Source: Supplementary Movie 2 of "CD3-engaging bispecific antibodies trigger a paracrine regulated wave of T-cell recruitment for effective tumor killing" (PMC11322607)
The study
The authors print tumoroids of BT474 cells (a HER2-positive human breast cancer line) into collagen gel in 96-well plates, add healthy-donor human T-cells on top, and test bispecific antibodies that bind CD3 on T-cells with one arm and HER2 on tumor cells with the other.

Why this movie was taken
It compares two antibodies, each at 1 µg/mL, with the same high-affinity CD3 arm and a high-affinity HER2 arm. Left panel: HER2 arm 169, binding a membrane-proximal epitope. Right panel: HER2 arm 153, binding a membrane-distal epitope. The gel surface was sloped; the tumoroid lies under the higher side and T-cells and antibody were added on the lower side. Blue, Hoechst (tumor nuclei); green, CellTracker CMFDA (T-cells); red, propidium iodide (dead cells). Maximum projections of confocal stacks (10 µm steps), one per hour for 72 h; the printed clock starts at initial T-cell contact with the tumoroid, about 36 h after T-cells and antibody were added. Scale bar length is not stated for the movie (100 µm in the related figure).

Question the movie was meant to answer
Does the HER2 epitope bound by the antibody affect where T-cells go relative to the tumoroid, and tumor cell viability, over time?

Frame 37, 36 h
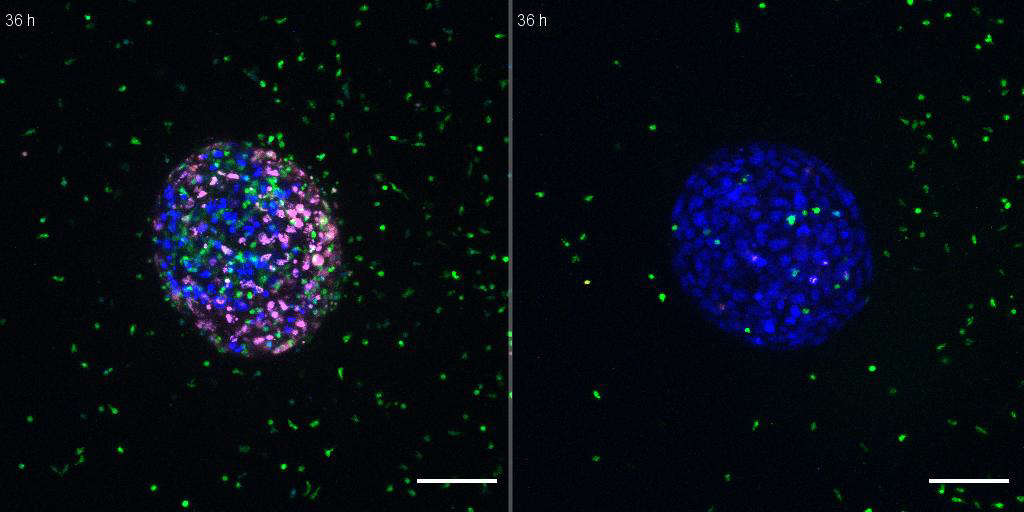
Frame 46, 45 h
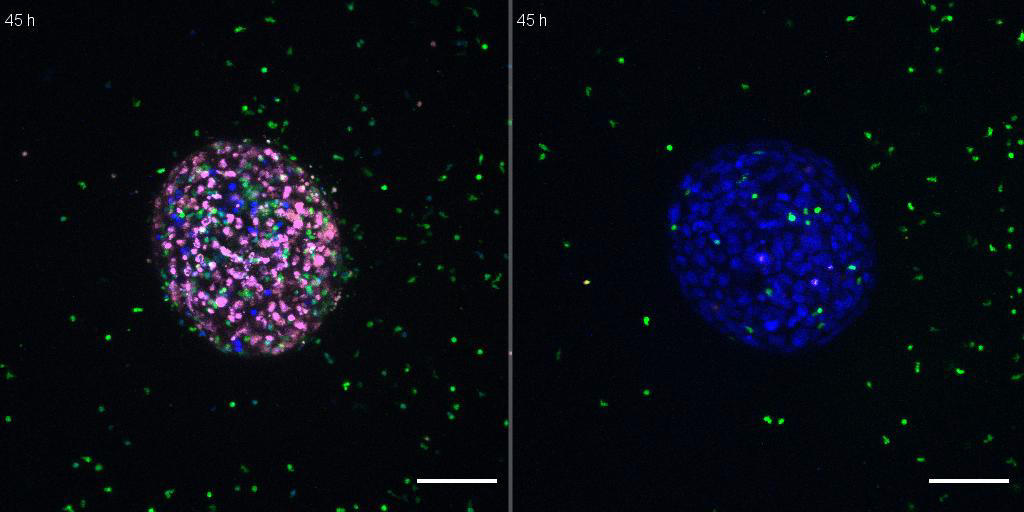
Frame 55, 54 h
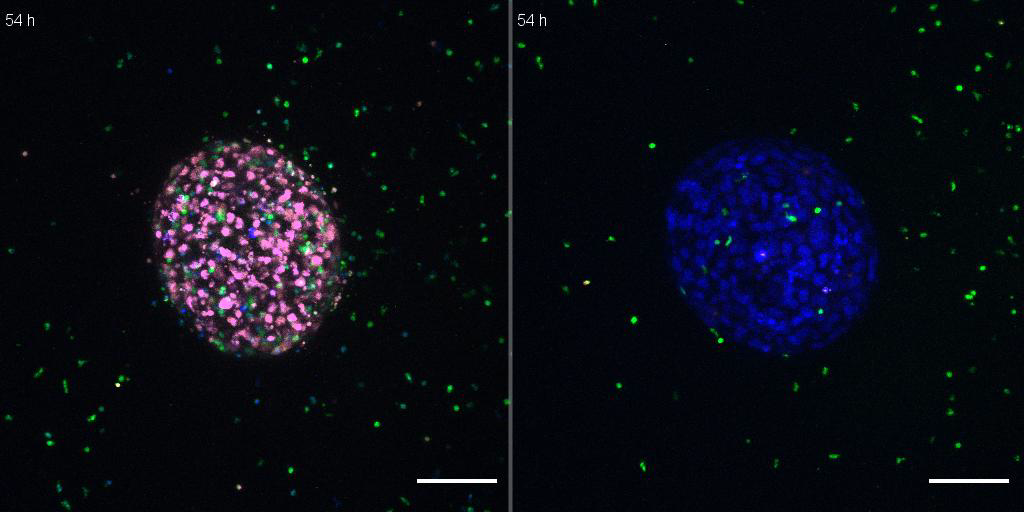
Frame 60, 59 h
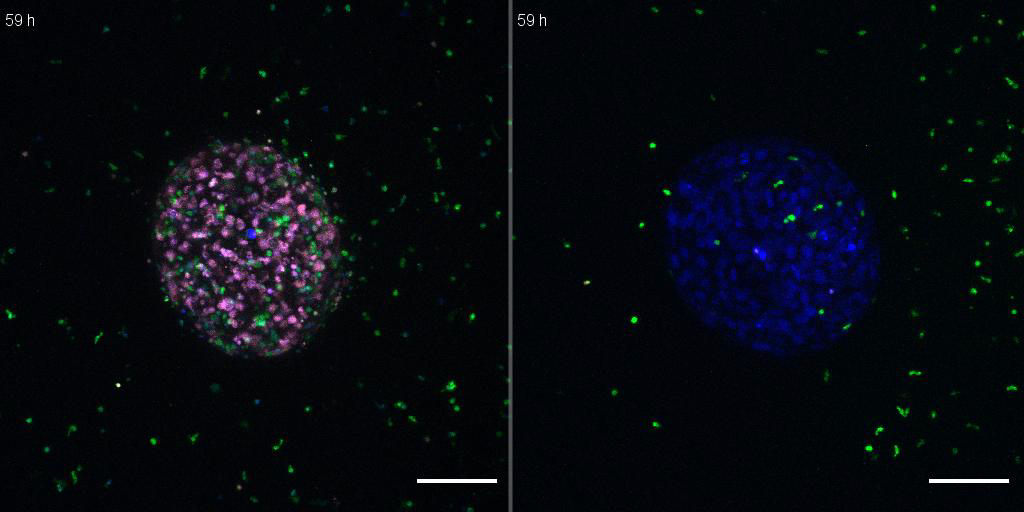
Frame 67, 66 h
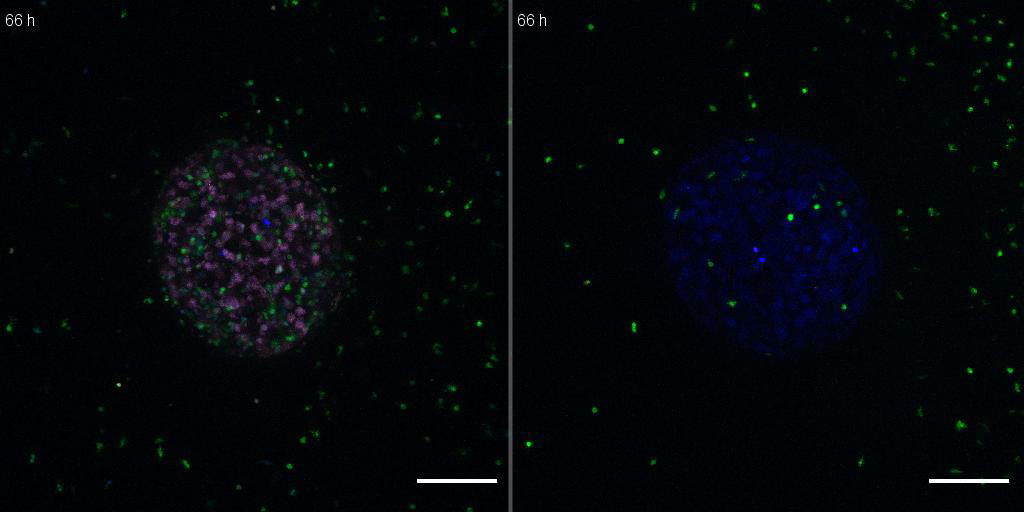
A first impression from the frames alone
A CMFDA-dim, Hoechst-visible T-cell population appears mainly with 169. Seen: by 54 h about a third of gel T-cells with 169 have weak CMFDA and visible Hoechst, against fewer than a tenth with 153. Known: division dilutes CMFDA. Inference: these may be activated, dividing T-cells leaving the tumoroid and taking up Hoechst from medium or corpses. If so, the fall in CMFDA signal underestimates how many T-cells remain. Stress or dye leakage is the main alternative.

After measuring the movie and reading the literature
T-cells near killed tumoroid gain blue dye
In one tumour ball being killed by T-cells, up to about a third of T-cells in the surrounding gel lost green label and showed blue DNA dye that had been given only to the tumour cells; in the one unkilled neighbour this was rare.

What cannot be tested comes first: the movie holds one tumoroid per arm, one frame per hour, and no marker of division, activation or dye release. Cause is therefore inferred.

What is seen is clear. With antibody 169, which drives killing, gel T-cells become CMFDA-dim and blue: 35 of 108 PI-negative cells at 54 h, against 3 of 61 with 153. The video's compression makes bright green cells ring in blue, so I integrated colour over whole cells and matched green brightness; blue rises with 169 and not with 153. Dimming by itself is less specific, since 153 cells dim too.

Only tumour cells were loaded with Hoechst, so blue in a T-cell most likely came from the tumour. Blue cells appear as tumour PI rises. Stationary gel cells gain blue in place, 20 of 41 tracks with 169 against 2 of 21 with 153 (p=0.002), also among tracks that never turn PI-positive (16/36 vs 1/18) and away from the tumoroid (14/28 vs 2/15). Dye released into the medium is the simplest reading, but early apoptosis in stationary cells would look alike. Hoechst passing to unlabelled neighbours is known (PMC4916289), as is contact transfer of cytosolic dye from tumour to T-cells (PMC3813479).

Are they dividing? Possibly. The paper reads CMFDA loss in recruited T-cells as proliferation, though its plot shows the same shift without antibody. Are they dying? Not at first: early blue cells move like green ones. Later about half are stationary and PI-type blobs rise. Did they leave the tumoroid? Early blue cells are commoner on the far side (8/42 vs 5/115 at frame 34), but not from frame 46 on, and no exit was tracked.

Replication is mixed. Movie 1's Herceptin arm repeats the blue rise, but its non-killing LbD2 arm shows a smaller, mostly static version, and in-place gain does not differ between arms (7/14 vs 3/5, p=0.56). Movies 3A/3B do not help. The link to killing thus rests mainly on this movie.

The figures of this experiment (Fig. 6) and its relatives (Figs 4, 5, 7) do not mention blue T-cells. The practical point is modest: late in this movie, CMFDA thresholds may miss T-cells and Hoechst is not strictly tumour-specific. The effect on the paper's counts was not measured, and the recruitment wave comes earlier, when few cells are affected. This is a known kind of dye caveat in a new setting.

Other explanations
1. Compression, crosstalk or low signal. For: ringing is visible. Against: box-integrated, brightness-matched, rare in the adjacent panel of the same frames. 0.03.
2. Dying T-cells: Hoechst up, CMFDA down. For: late arrest and PI rise; some static tracks go to PI; Movie 1 blue cells mostly static and present in LbD2; stationary cells gaining blue may be pre-PI apoptotic. Against as whole explanation: early blue cells move like green ones; motile blue share at frames 49-61 is 192 of 850 non-PI motile detections with 169 vs 6 of 630 with 153. Whole 0.15; late component 0.8.
3. Contact-labelled T-cells that left the tumoroid. For: far-side excess, frame 34: 8/42 left vs 5/115 right, p=0.006; frames 22 and 28 p=0.03 and 0.02. Against: gone at frames 46-58 (4/21 vs 16/66; 8/25 vs 18/62), no late distance gradient, in-place gain; far-side cells could have walked round rather than through. No exit was tracked: one greenish-cyan cell near the edge in Movie 3A is only suggestive. Contributor 0.25.
4. Tumour fragments or BT474 cells: size and motility argue against; some nearly pure-blue objects stay unclassified. 0.05.
5. Altered dye efflux on activation: untested.

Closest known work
PMC4916289 (opened in passages), nearest: almost all unlabelled stem cells next to Hoechst 33342-labelled ones became Hoechst-positive, more weakly; across a transwell only at the higher dose. Same: Hoechst passes to unlabelled neighbours. Differs: no killing, no T-cells, no collagen. Its low dose (0.5 ug/mL, no transwell transfer) and high dose (5) bracket the 1 ug/mL used here, so transfer through medium is possible but not assured.
PMC3813479 (opened in passages): T-cells take up CMFDA cytosol from tumour cells by contact, not across transwells. Same: tumour-loaded dye ends in T-cells. Differs: cytosolic dye, contact needed, flow cytometry.
PMC11322607 (source): CMFDA loss in recruited T-cells.
PMC6393977 (abstract only) names leakage as a Hoechst problem.
Left as new: only that this occurs in this killing assay, unevenly and with killing in one movie.

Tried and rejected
A check gave no output; rerun with a faster background filter. Distance gradient as evidence for egress: present at frames 37-42 (0.22 near, 0.10 far), flat by 50-62. Side asymmetry: significant at frames 22, 28 and 34 only, not at 37-58. In-place gain in Movie 1: no arm difference. Movies 3A/3B: no early 169-specific blue. Division not testable at 1 h spacing. Frames 64-73 excluded for fading.

